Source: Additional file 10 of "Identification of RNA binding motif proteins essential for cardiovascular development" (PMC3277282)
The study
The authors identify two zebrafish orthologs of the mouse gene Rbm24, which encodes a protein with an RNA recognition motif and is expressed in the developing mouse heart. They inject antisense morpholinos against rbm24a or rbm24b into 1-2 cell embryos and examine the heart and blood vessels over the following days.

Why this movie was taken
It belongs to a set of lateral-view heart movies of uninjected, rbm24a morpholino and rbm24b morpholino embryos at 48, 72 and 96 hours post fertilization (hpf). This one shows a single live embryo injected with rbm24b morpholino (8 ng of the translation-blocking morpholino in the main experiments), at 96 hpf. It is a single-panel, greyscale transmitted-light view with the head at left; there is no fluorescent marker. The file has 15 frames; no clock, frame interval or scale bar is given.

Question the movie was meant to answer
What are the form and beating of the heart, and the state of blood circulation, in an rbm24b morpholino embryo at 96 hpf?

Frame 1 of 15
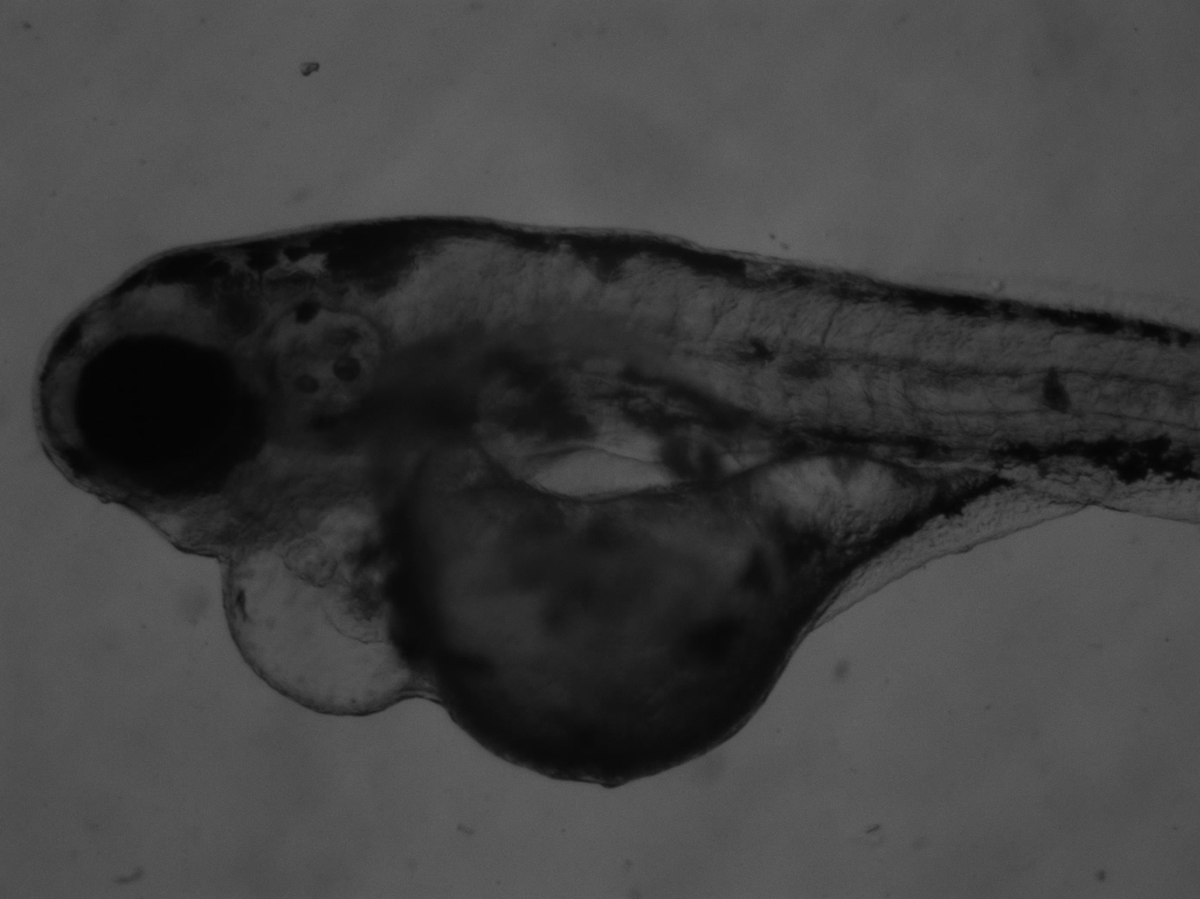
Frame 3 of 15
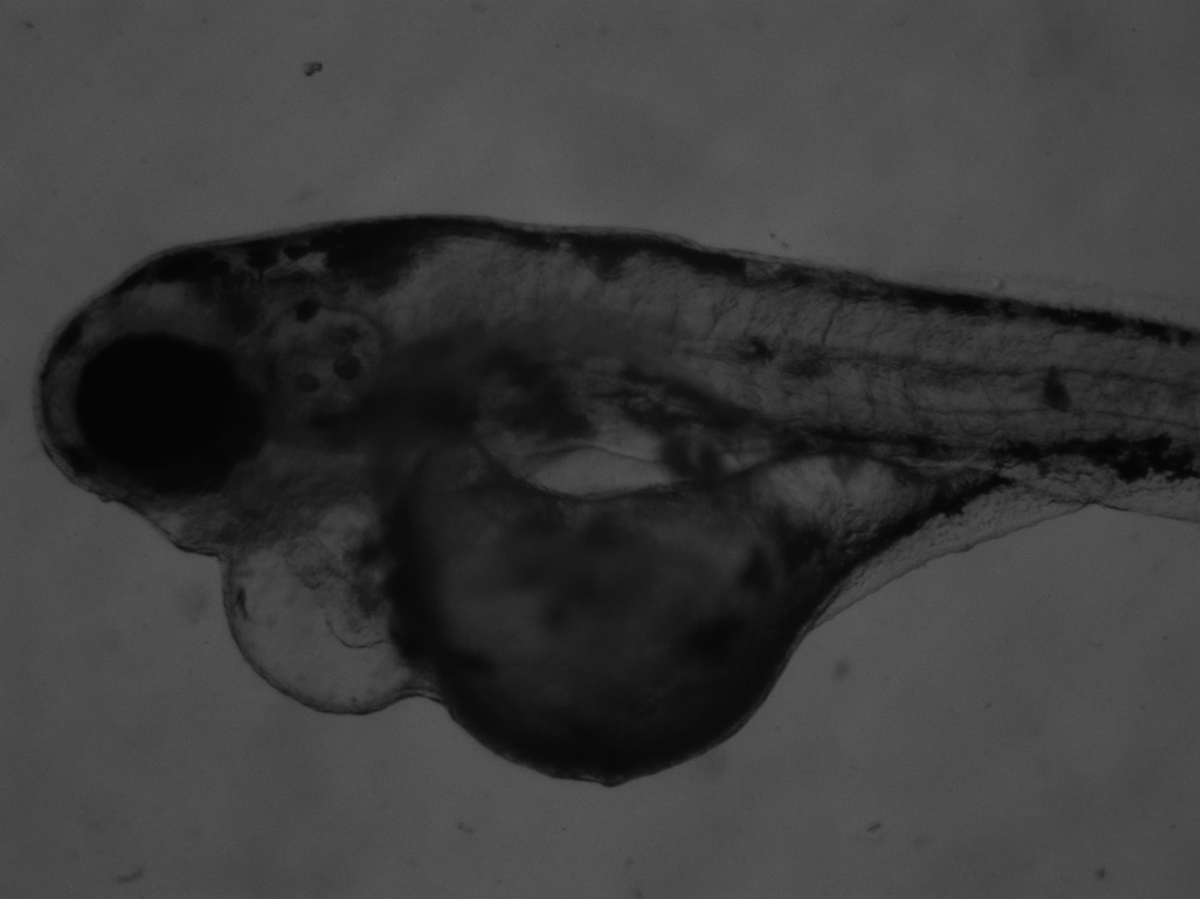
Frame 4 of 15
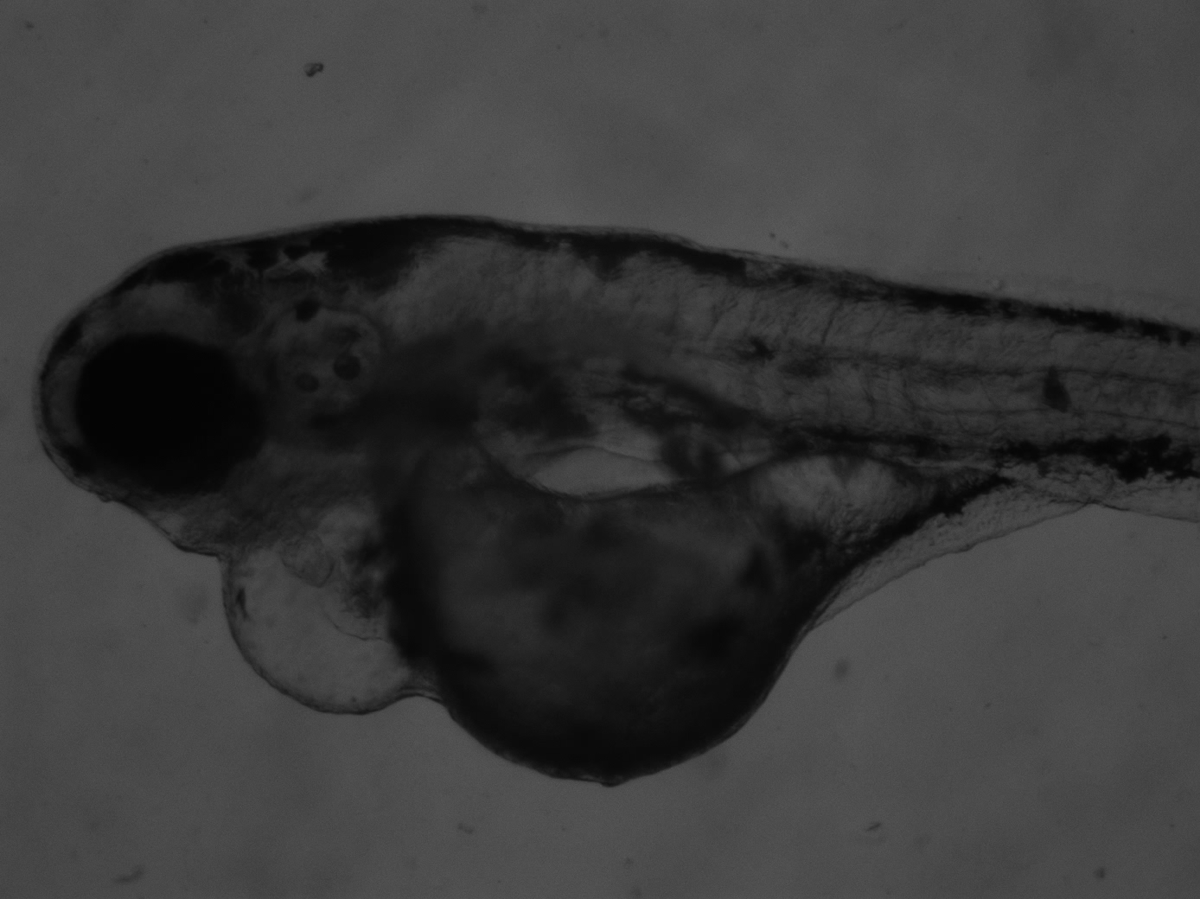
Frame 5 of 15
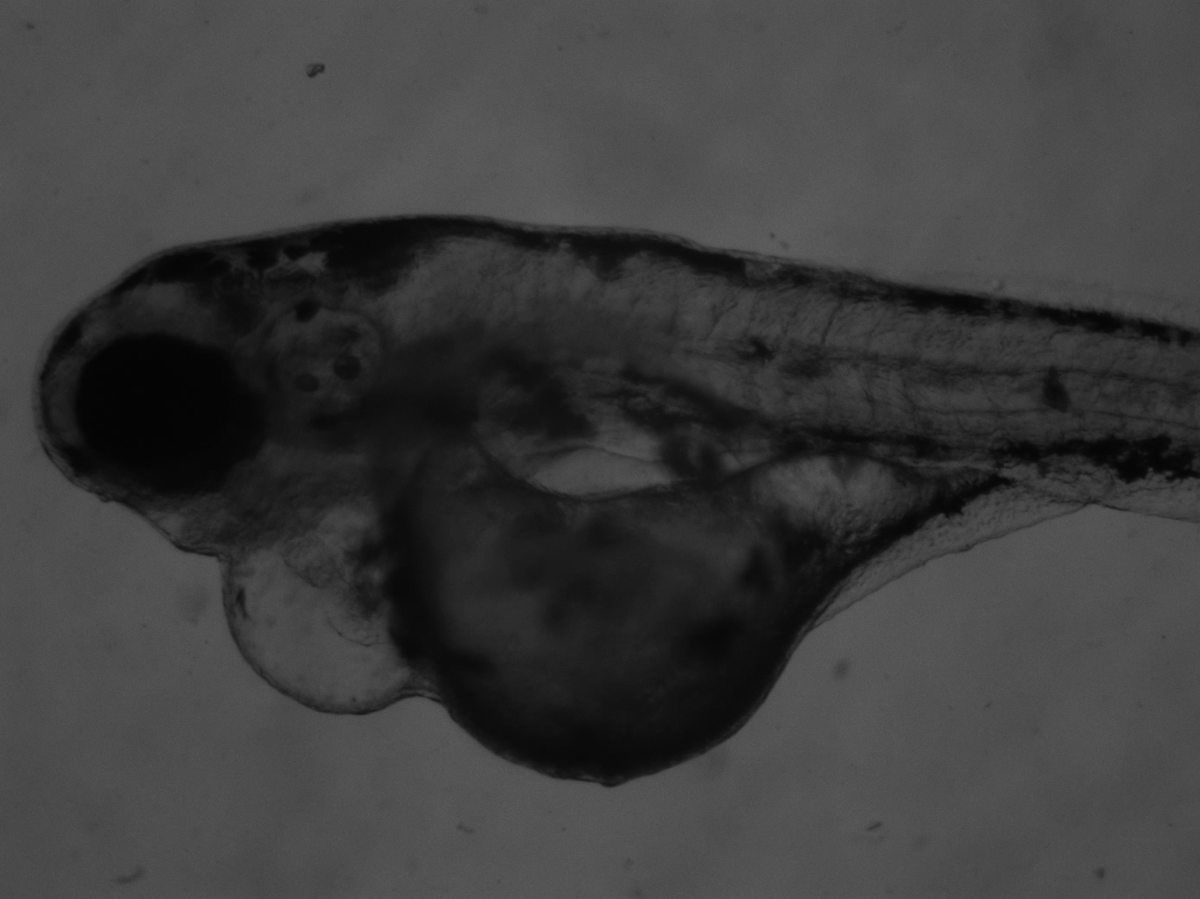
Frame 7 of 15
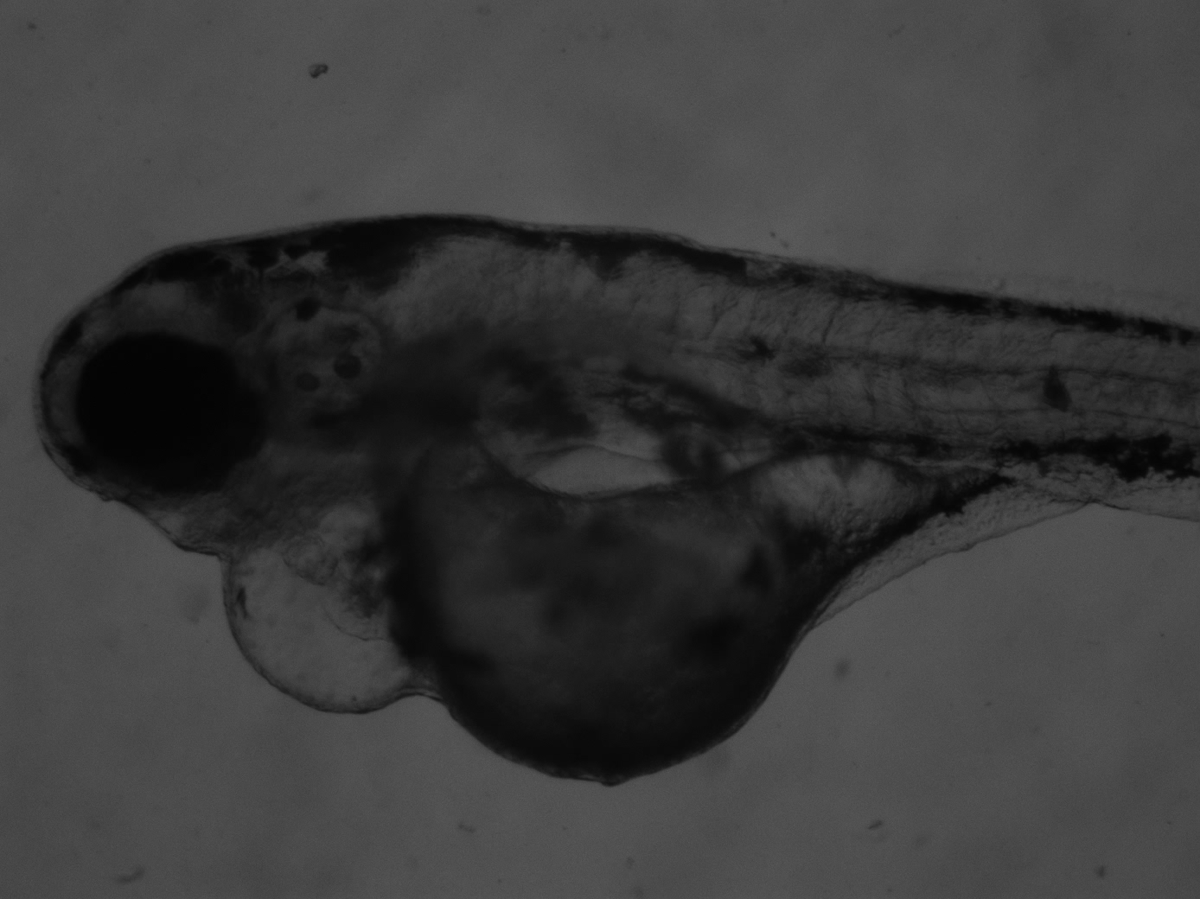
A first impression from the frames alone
The heart beats throughout, but the ventricle stays pale and no blood is seen moving in the trunk. Seen: the atrial free wall moves in and out to the end, while the ventricle is equally pale in its rounded and tapered states and nothing moves along the trunk vessels above noise. Known: concentrated red cells darken a filled chamber in transmitted light. Inference: the failure is not a stopped heart. It could lie in weak ejection, a blocked outflow or atrioventricular canal, too few red cells, or vessels that did not form or leak. Scarce red cells or failed vessels would be a phenotype separate from contractility, which matters because the study examines both heart and vessels. Very slow or sparse flow could be missed.

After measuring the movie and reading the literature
Blood may still creep where flow looked absent
In this one fish embryo the heart keeps beating and its ventricle stays pale, but four of four specks followed at the position of the main trunk artery creep slowly tailward, so the blood is probably not quite still although the first reader saw none moving and the caption says none is detectable.

The first reader saw a heart that beats throughout, a ventricle that stays pale, and no blood moving in the trunk. The first two hold in this embryo; the third does not. One thing must be said first: no marker identifies blood or vessel, and there is no clock, so the identity and true speed of what moves are untested.

The atrial wall swings out and in five times, to the end of the movie. The ventricle changes shape without darkening: its core stays at 70-73% of background in 15 of 15 frames, against 94-95% for edema fluid and about 55% for the dark patch by the atrium. It never fills with packed red cells, although this cannot show how much fluid it ejects.

In the trunk, local registration reveals a narrow line of change just under the notochord, where the dorsal aorta should lie. Four of four dark specks followed along it advance tailward, by 10-23 px in 13 steps. With the frames reversed, five of five go the other way. Of 25 parallel bands, none shows comparable signal or coherence (best r 0.38 against 0.79), apart from an edge of the same motion just below the line, and synthetic specks moving at 1-1.5 px per frame are recovered correctly. Uninjected embryos show strong flow by the same variance map.

Some results go against the reading. One control band almost matched the moving-line score, so that score alone proves nothing; one bath speck drifts as fast; nothing moves farther back or in a vein. The two other rbm24b movies do not show coherent creep: at 48 hpf spots flicker with weak coherence, at 72 hpf they show none.

The best explanation, about 75% likely, is a trickle of blood cells in an open stretch of aorta. Material in the nearby pronephric duct is the main rival. Why output is so low is not tested: weak contraction, heart shape, distal vessel failure and scarce cells all remain.

The reader's inference that the failure is not a stopped heart is right, and the paper makes it: rbm24b morphant heart rate is normal at 96 hpf, and the authors turn to structure and vessels. The caption itself reports 'no detectable circulation' in this 'severe example', so the finding as written is in print. The text's 'reduced' and 'little to no' circulation fits a trickle. What is new is a modest, single-embryo correction to one caption. Timed imaging of labelled red cells and vessels would decide it.

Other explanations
1. Complete arrest (first reader, caption): against it, directed motion that reverses with frame order and is not matched in 25 parallel bands. About 5%.
2. Material carried tailward in the pronephric duct near the aorta: fits direction and position; not excluded without a marker. About 10%.
3. Drifting debris in front of or behind the trunk: one bath speck moves +17 px in x and +8 in y, similar in speed; others are still or go the other way. Several specks confined to one 10-px line are not expected. About 7%.
4. Registration residue: drift at most 3.2 px, mainly vertical, neighbouring tissue static. About 1%.
5. Time-sampling makes faster or to-and-fro flow look slow: net tailward advance is seen, but motion within a frame interval is untested.
6. No red cells at all: argued against if the specks are blood. Too few, or cells pooled upstream, stays open; the dark patch by the atrium could be pooled blood or pigment.
7. Vessels never formed or leak: argued against only for this anterior stretch; block or leak farther back stays open.

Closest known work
PMC3277282 (source, opened) is the nearest: same embryo, beating heart and failed circulation are reported. What is left as new is only the slow tailward creep at the aorta's position, in one embryo, where the caption says none is detectable.
PMC4149414 (opened, keyword passages): same morphants' somites; refers back to the heart result; no flow in passages read.
PMC7773828 (opened, keyword passages): rbm24a mutants, severe heart defects, death by 9 dpf; other paralog, no flow in passages read.
PMC5359592 (opened, keyword passages): cites zebrafish Rbm24 loss impairing sarcomeres and contractility; fits weak ejection, no trickle in passages read.
PMC3819623 (opening only): measures caudal vein flow after ventricular injury; different cause.
Poon et al. 2012 seen only as a citation.

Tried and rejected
Whole-frame registration did not show the line; local registration, high-pass filtering and linear detrending did. The first tracker's search window leaned tailward (-3 to +4 px), so it was repeated with a symmetric window, reversed frames, 25 control bands and synthetic specks. The moving-line score alone was rejected as proof, since one control band nearly matched it. S4 as a repeat was rejected: coherence is weak. Dark atrial patch as pooled blood: constant brightness, pigment equally possible. Speed in micrometres per second: no clock or scale bar. The caption's 'marked irregularity': not properly testable at 2.75 frames per cycle. Control heart brightness as a filling comparator: uninformative.

